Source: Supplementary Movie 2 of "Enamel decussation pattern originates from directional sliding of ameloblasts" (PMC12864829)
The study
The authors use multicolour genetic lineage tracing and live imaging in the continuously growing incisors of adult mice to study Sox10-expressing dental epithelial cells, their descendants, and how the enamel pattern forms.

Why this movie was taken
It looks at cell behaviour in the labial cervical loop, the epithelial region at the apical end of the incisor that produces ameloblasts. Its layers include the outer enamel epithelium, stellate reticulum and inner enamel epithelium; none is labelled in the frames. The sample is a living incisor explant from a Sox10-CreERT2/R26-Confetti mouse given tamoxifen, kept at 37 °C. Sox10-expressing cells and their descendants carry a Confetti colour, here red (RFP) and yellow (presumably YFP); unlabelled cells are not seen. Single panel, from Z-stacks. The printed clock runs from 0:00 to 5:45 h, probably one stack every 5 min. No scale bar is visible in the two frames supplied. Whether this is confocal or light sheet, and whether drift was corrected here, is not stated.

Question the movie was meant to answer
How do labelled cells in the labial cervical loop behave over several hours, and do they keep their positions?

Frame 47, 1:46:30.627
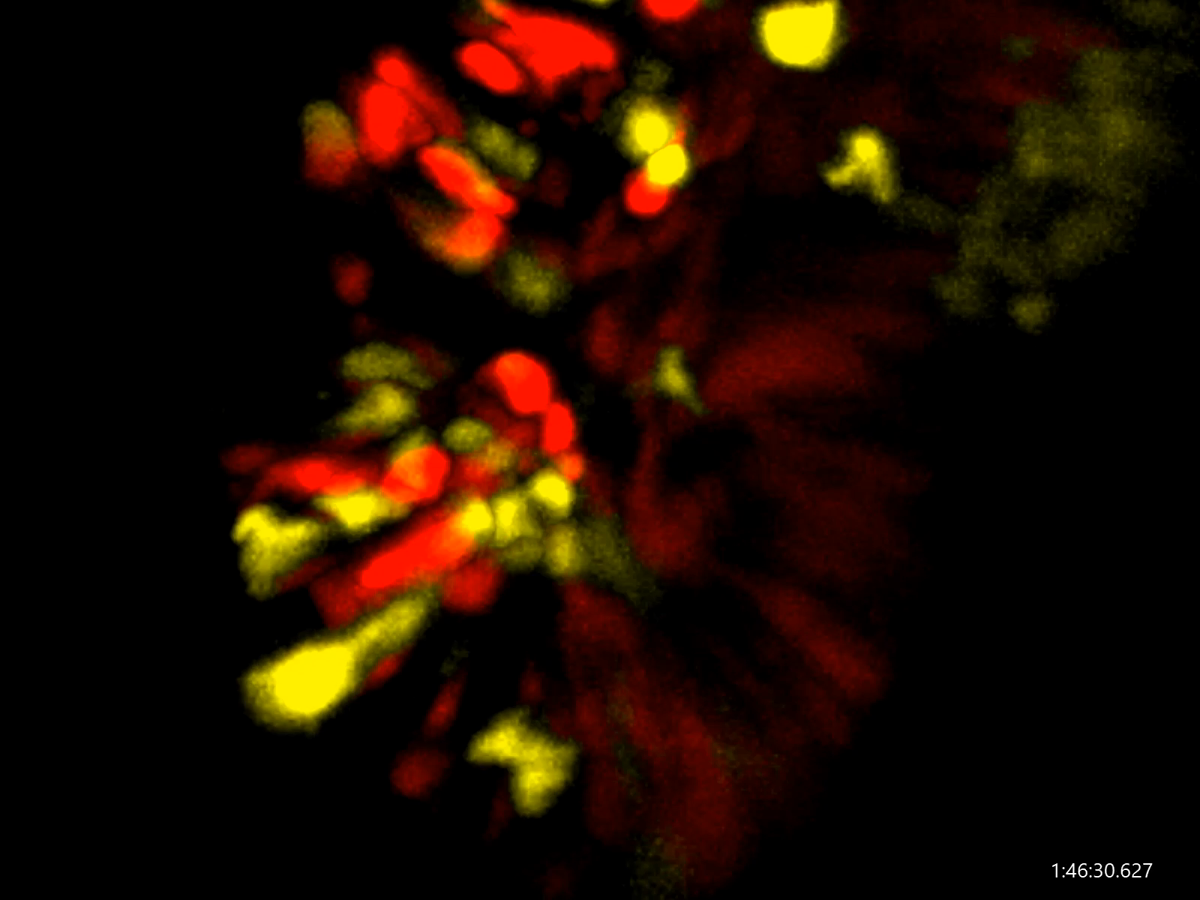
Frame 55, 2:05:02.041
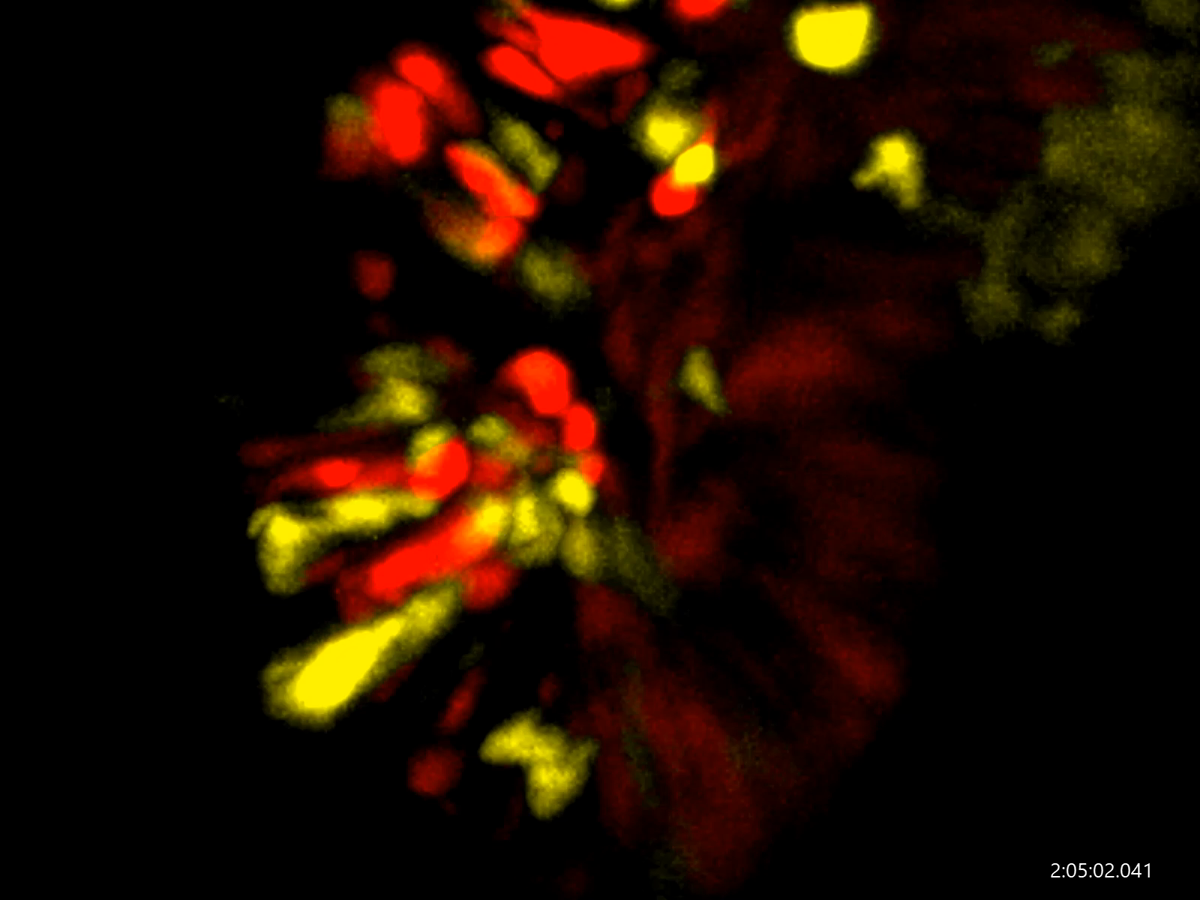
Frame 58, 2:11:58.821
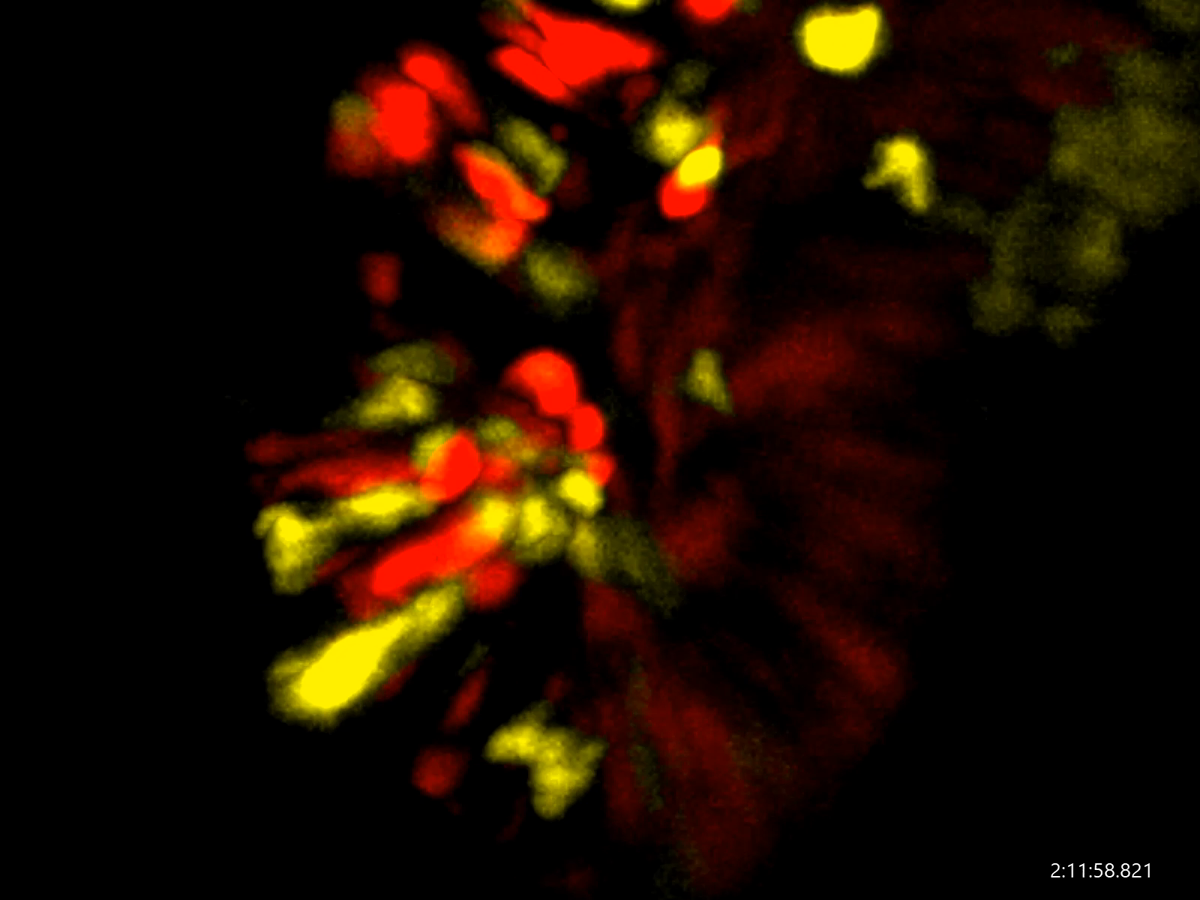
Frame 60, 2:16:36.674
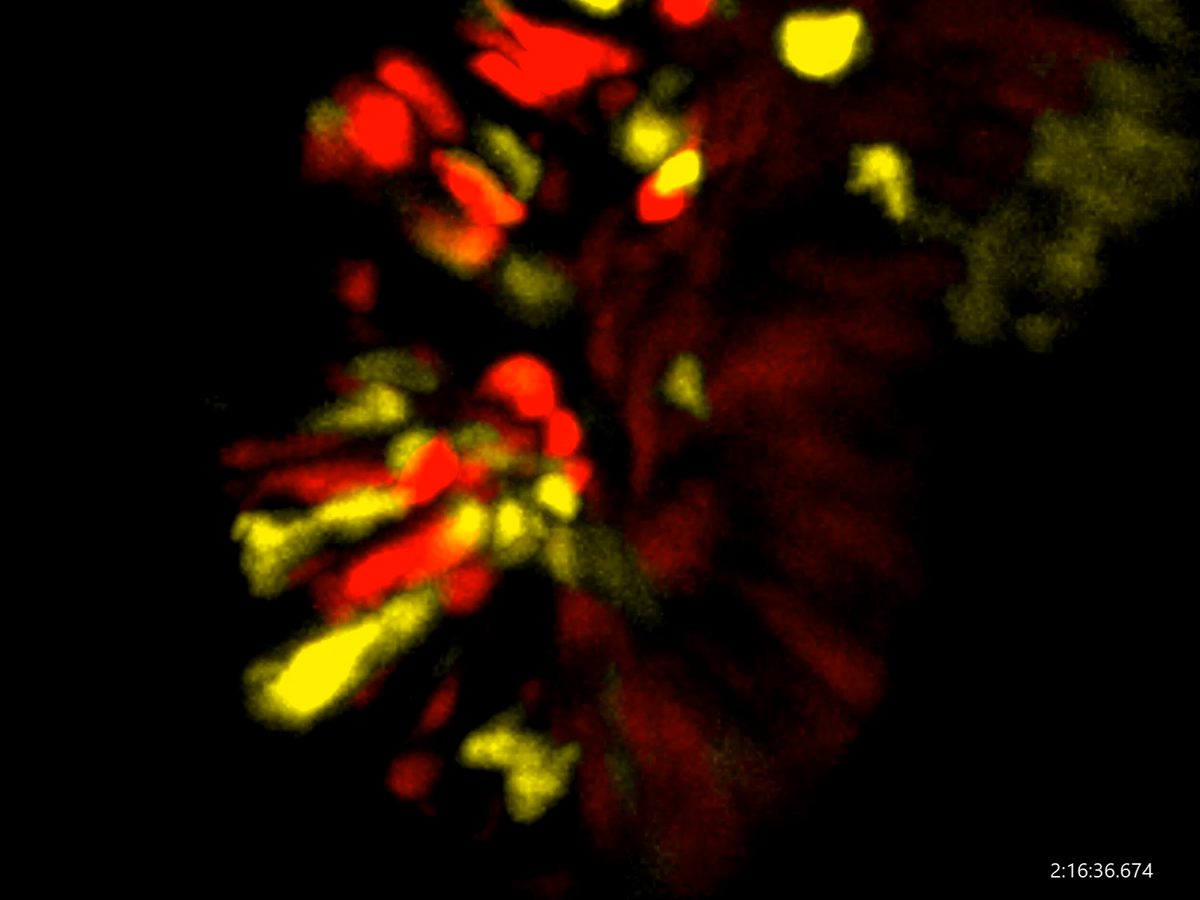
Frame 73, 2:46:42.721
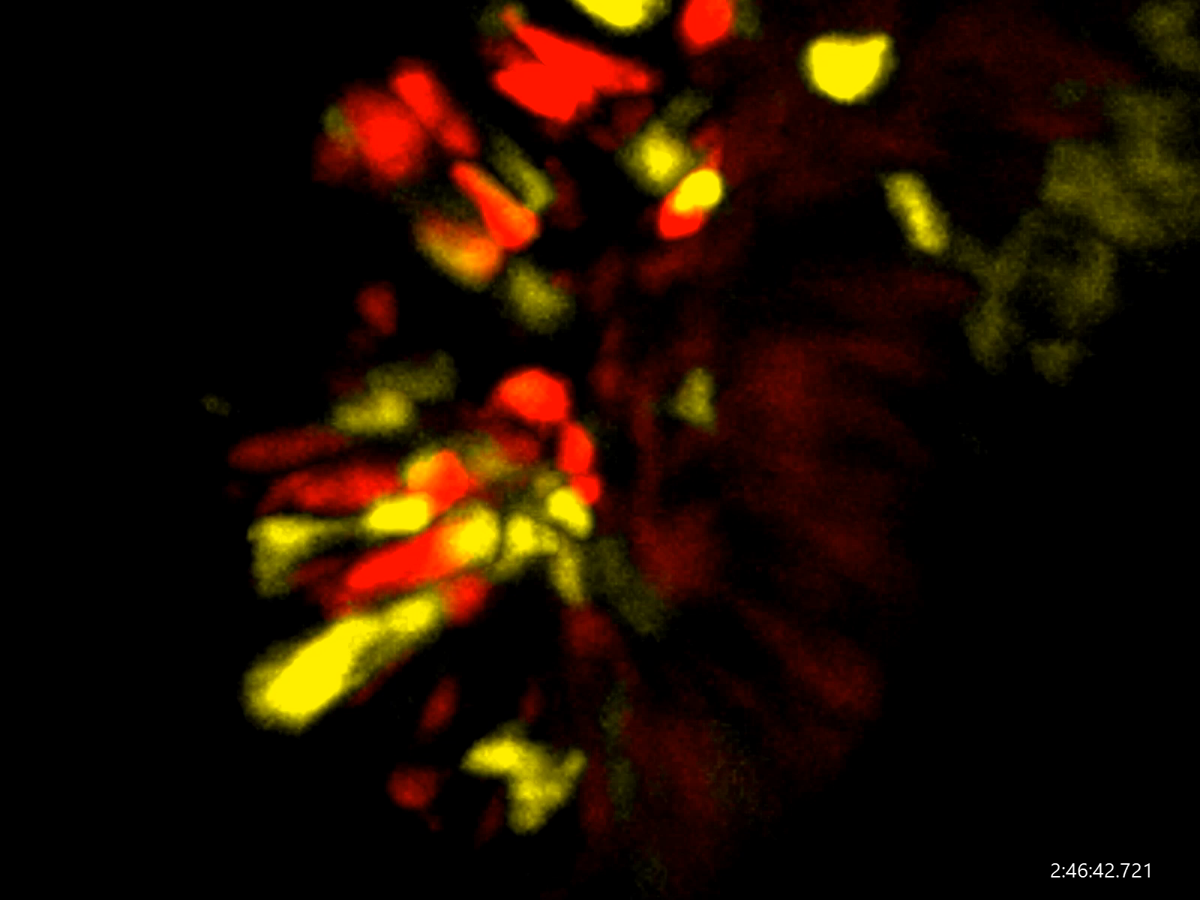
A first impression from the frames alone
A tall YFP cell transfers most of its bulk inward along a pre-existing thin stalk but keeps an outer arm. Seen: the cell starts with a swollen outer end. Its signal then thins at a waist, collects in an inner body between the same RFP neighbours, and stays inward to the end while the outer arm dims. Inference: this could be a cell caught leaving an outer layer, with the body translocating before the outer attachment is released, or nuclear movement within a tall cell. Two touching cells in depth are not excluded. No layer is marked, so entry into stellate reticulum is not shown.

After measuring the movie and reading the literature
Cell body moves inward; its "arm" is unresolved
In one living mouse incisor explant, one bright cell body moves inward from the outer layer, a move the source paper already outlines, but the film cannot show whether the part left outside is an arm of that cell or a second cell of the same colour.

The decisive test could not be run. Whether this is one cell or two needs raw Z-stacks or a membrane or nuclear marker, and the movie offers only a saturated projection. The substitute I tried, a cleft in the outer swelling, came out against a firm conclusion. Cell i is cleft in 8 of its first 17 time points, but the lower YFP cell is also cleft at 16 of 70, and cell i's own cleft disappears at 21-30 and 72-86 min.

What is seen is one event, in 1 of 2 tall YFP cells of the fan, in one explant. A discrete bright body appears further in between 90 and 106 min. Outer signal falls from about 800 to 100 (10^3 units) over the movie, while inner signal rises from about 45 to several hundred. The total also halves and the inner share is only 31% at 106 min, so "transfers most of its bulk" is not established. RFP neighbours are nearly still during the step, and the lower YFP cell brightens, which argues against drift and bleaching. That lower cell also shifts inward from about 106 min, so a shared depth or shape change may contribute. A stalk is visible from the start, though it fades at 25-55 min.

Two touching cells remain my first choice, at about 50%: two strands overlap at 97 min, are nearly apart at 101-111 min, and the remnant ends as a lobed body. One cell with a lingering arm is about 35%: the bridge refills at 141 min and clefts are not specific. Depth or relaxation is about 15%. These are judgements. Cause and mechanism are untested.

The source paper already reports the move. Figure 5c-g is this movie flipped; this is cell i, drawn leaving the outer enamel epithelium for the stellate reticulum. Its outlines fit both readings: at 0 min only part of the swelling is cell i, at 2 h 15 one outline spans both layers, and at 5 h 45 the remnant is left out. The stalk, waist and remnant are not discussed. Figure 6 and the supplement's legends add nothing on it.

Layer exit with a lasting attachment is established in zebrafish forerunner cells, and delamination is filmed in embryonic mouse epidermis. In the molar placode, stratification needs division. What would be new is a retained outer arm in an adult tooth cell, and this movie does not establish it.

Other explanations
1. One cell, body moves in, outer arm stays (about 35%). For: early stalk; refilled bridge; continuous 5f outline; clefts are not specific to cell i. Against: two overlapping strands at f43; bulky lobed remnant.

2. Division, one daughter moving in (about 10%, included in the 50% above). For: the stalk dims and the cleft vanishes at 21-30 min before a deep cleft at 42-60 min; the paper reports a division at cell iii. Against: a cleft of 0.30 already at 7-12 min; no nuclear marker; no division reported for cell i.

3. Depth, tilt or explant relaxation as main cause (about 15%). For: the lower YFP cell gains inner signal and its centroid moves inward, starting by 106-120 min; cells shorten and round in Movie S1. Against: the step at 90-106 min is abrupt and local, with RFP neighbours nearly still.

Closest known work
Nearest: PMC12864829 (source, opened): same cell and same move from OEE into SR. What is left: description of the stalk, the waist and the outer remnant, without a decision on cell number.

PMC8460252 (opened): zebrafish forerunner cells delaminate while keeping long-lasting apical attachments. Same idea, proven there; different tissue and side of attachment.

PMC8163813 (opened, selected passages): time-lapse of embryonic mouse epidermis with delamination. Same kind of layer exit, different tissue.

PMC4760321 (opened, selected passages): mouse molar placode, where stratification needs division and simple delamination is not sufficient; planar division followed by extrusion is left open.

PMC5653239 (abstract only): neuronal delamination by apical abscission.

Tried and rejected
Cleft as proof of two cells: rejected after the control, because the lower YFP cell also shows clefts. General bleaching: rejected, the lower YFP cell brightens. In-plane drift: rejected as sole cause, the event remains after registration. Spliced frames: none seen; repeats are regular and f66 is only softer. Clean break between the parts: not established; saturation and neighbouring yellow cells make the saddle unstable after about 160 min. Inner-peak tracking for speed: failed, it locked onto neighbours at the x=250 limit, and the whole-axis centroid after about 145 min is contaminated. Movie S1: gave no test.

